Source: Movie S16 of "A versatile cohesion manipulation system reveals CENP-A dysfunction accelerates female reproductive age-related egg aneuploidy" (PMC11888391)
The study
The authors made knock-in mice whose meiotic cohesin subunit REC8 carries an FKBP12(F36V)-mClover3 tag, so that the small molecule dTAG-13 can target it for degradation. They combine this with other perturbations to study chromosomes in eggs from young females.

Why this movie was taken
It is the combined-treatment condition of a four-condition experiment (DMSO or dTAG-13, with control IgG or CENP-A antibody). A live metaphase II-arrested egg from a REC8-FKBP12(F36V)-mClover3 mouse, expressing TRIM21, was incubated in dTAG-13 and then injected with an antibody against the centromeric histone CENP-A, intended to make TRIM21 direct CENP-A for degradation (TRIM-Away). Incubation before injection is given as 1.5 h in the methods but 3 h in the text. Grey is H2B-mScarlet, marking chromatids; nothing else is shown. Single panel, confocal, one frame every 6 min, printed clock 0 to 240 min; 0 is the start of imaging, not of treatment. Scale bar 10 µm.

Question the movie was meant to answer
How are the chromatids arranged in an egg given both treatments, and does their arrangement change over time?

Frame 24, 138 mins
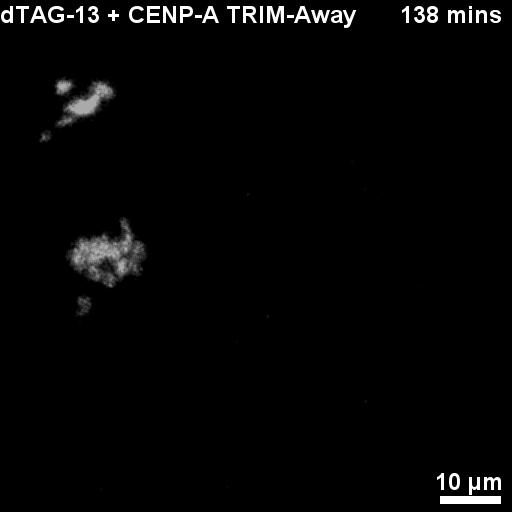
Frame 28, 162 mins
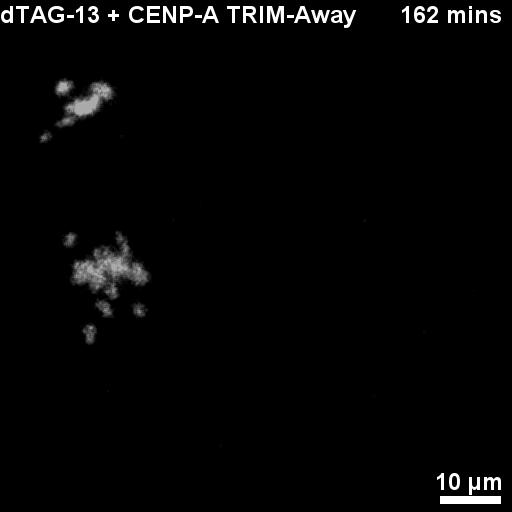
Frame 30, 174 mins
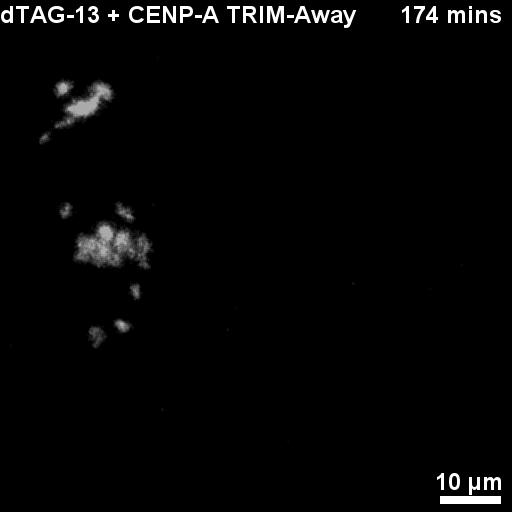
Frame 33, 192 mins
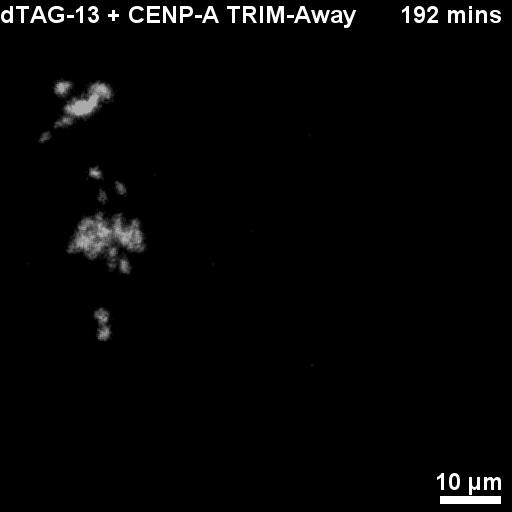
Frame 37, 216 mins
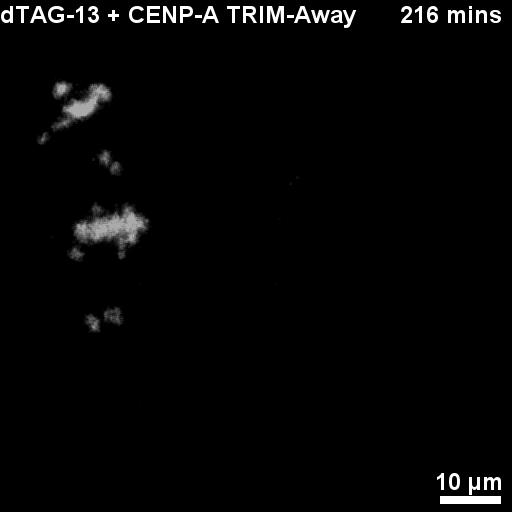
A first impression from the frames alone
One detached body splits in two, and its halves then take opposite fates. Seen: a projection present from 138 min stays attached for about 30 min, is clear of the plate by 174, looks two-lobed at 180 and is two bodies by 192. From 192 to 216 min the outer body moves away from the plate toward the polar-body side while the inner one goes back to the plate edge. Inference: this may be a chromosome whose sisters parted only after it left the equator, with one sister going to the near pole and the other pulled back toward the opposite pole. That would imply that at least some kinetochores still pull despite the CENP-A targeting. Two unrelated chromatids overlapping by chance is the main alternative.

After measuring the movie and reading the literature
Detached chromatin body parts into two unequal pieces
In one treated mouse egg, a piece of chromosome left the central plate and appeared as two pieces, one moving outward and one returning, but whether they were sister halves cannot be told, and similar partings are seen in eggs without the CENP-A treatment.

When the cohesin that ties sister chromatids together is lost from a mouse egg held at metaphase II, chromatids are pulled from the plate and scatter. Did one detached body in the combined-treatment egg leave as a joined pair and come apart afterwards? The test that would decide, centromere labels in 3D, is not in these files, so the cause stays untested.

What is seen, once in one egg: an arm on the polar-body side of the plate (138-168 min) is followed at 174 min by a free body 3.9 µm long. At 180 it is two objects 2.1 µm apart, touching at 186 and separate from 192. By 216 they are 7.6 µm apart. From 192 to 216 the outer goes from 8.3 to 10.0 µm from the plate centre and the inner from 6.7 to 4.0. The polar body does not move, so this is not drift, but it is a projection of a turning plate.

That they are sisters is not shown. Sisters carry equal DNA, yet the inner piece is dimmer in 6 of 6 frames at every setting tried (mean ratio 0.40-0.64), and the parent was no brighter than its brightest single neighbour by any useful margin. Two results weaken this: tracked single bodies vary up to 1.55-fold in brightness, and the parent's 13.8 units fall to 9.7 on parting, although brightness adds up in 3 of 3 merges of other bodies. Those merged bodies also part again, so a lobed body becoming two is weak evidence. I favour two probably non-sister chromatids leaving together (about 50%) over late-parting sisters (about 30%).

The better lead lies in the dTAG-13-only movie: one detached body of about 21-23 units becomes two of ratio 0.83-0.89. That is 1 clear case in 5 other movies. Off-plate partings of unproved parentage also occur in S8 and S12. None of these three eggs had CENP-A targeting, so nothing here is specific to it; S14 and S15 had too few detached bodies to test.

Opposite fates are ordinary. The same group tracked separated chromatids in eggs with reduced Rec8 and found outward migration, and return to the equator in about 62% (PMC9858517). Continued pulling says little about the CENP-A treatment, which removed only about 30%.

The source shows scattering volumes, counts and stills (Figs 2-5, S5), and I found no account of single bodies parting. What remains new is only the possibility that some bodies leave as pairs. Two close centromeres at detachment would support it; two separate, different chromatids would refute it.

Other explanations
1) A dyad left the equator and its sisters parted off the plate (first reader), about 30%. For: single elongated body, two weak peaks at 174, near-coincident lobes at 180; in S6 one body of 20.6-22.6 becomes 10.3+8.5, 12.2+10.1, 11.2+10.0, 12.8+10.9 (ratio 0.83-0.89), about twice a single body there. Against: unequal pieces and no double-sized parent here. 2) The inner body came separately from the plate, or spindle rotation in depth makes the opposite motion, about 15%. For: 6 min gaps; the plate's projected minor axis falls 8.1 -> 5.6 µm in frames 29-37; the 30% brightness mismatch. Against: neighbour body A changes little (plate centre 10.8 -> 11.7 µm; edge 6.6 -> 8.7) while the inner body loses 2.7 µm; without z this is not excluded. 3) One chromatid stretched or broken in two, about 5%: the pieces together (about 12 in windows) equal one ordinary body; no label tests it.

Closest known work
PMC9858517 (passages opened; same group) is nearest: 3D-tracked separated chromatids in mouse metaphase II eggs with partial Rec8 loss move away from the equator, and about 62% of misaligned ones return (31% with cytochalasin D). Same: outward movement and return. Differs: no CENP-A targeting; passages read do not describe a body parting after leaving the plate. What is left as new is only that possible off-plate parting. PMC12618256 (passages opened): published version of the source, amplified scattering with both treatments; no such event in passages read. PMC3149067 (passages opened): human mitotic cells; off-plate bodies in scattered cells stained as single chromatids, which favours separation at the plate. PMC11888391 (opened): source.

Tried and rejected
Saturation, repeated frames and stage drift rejected. Display offset as sole cause of unequal pieces: rejected for added offsets 0-20. "The ratio proves non-sisters": rejected, because tracked single bodies themselves vary up to 1.55-fold. "Kinetochores still pull despite CENP-A targeting": not informative, CENP-A falls only about 30%. Automatic split count as a rate: rejected, it missed the known S6 event. Matching Fig. 5A stills to this egg failed. Seven open-access title/abstract searches found no direct report; that is a limited search.

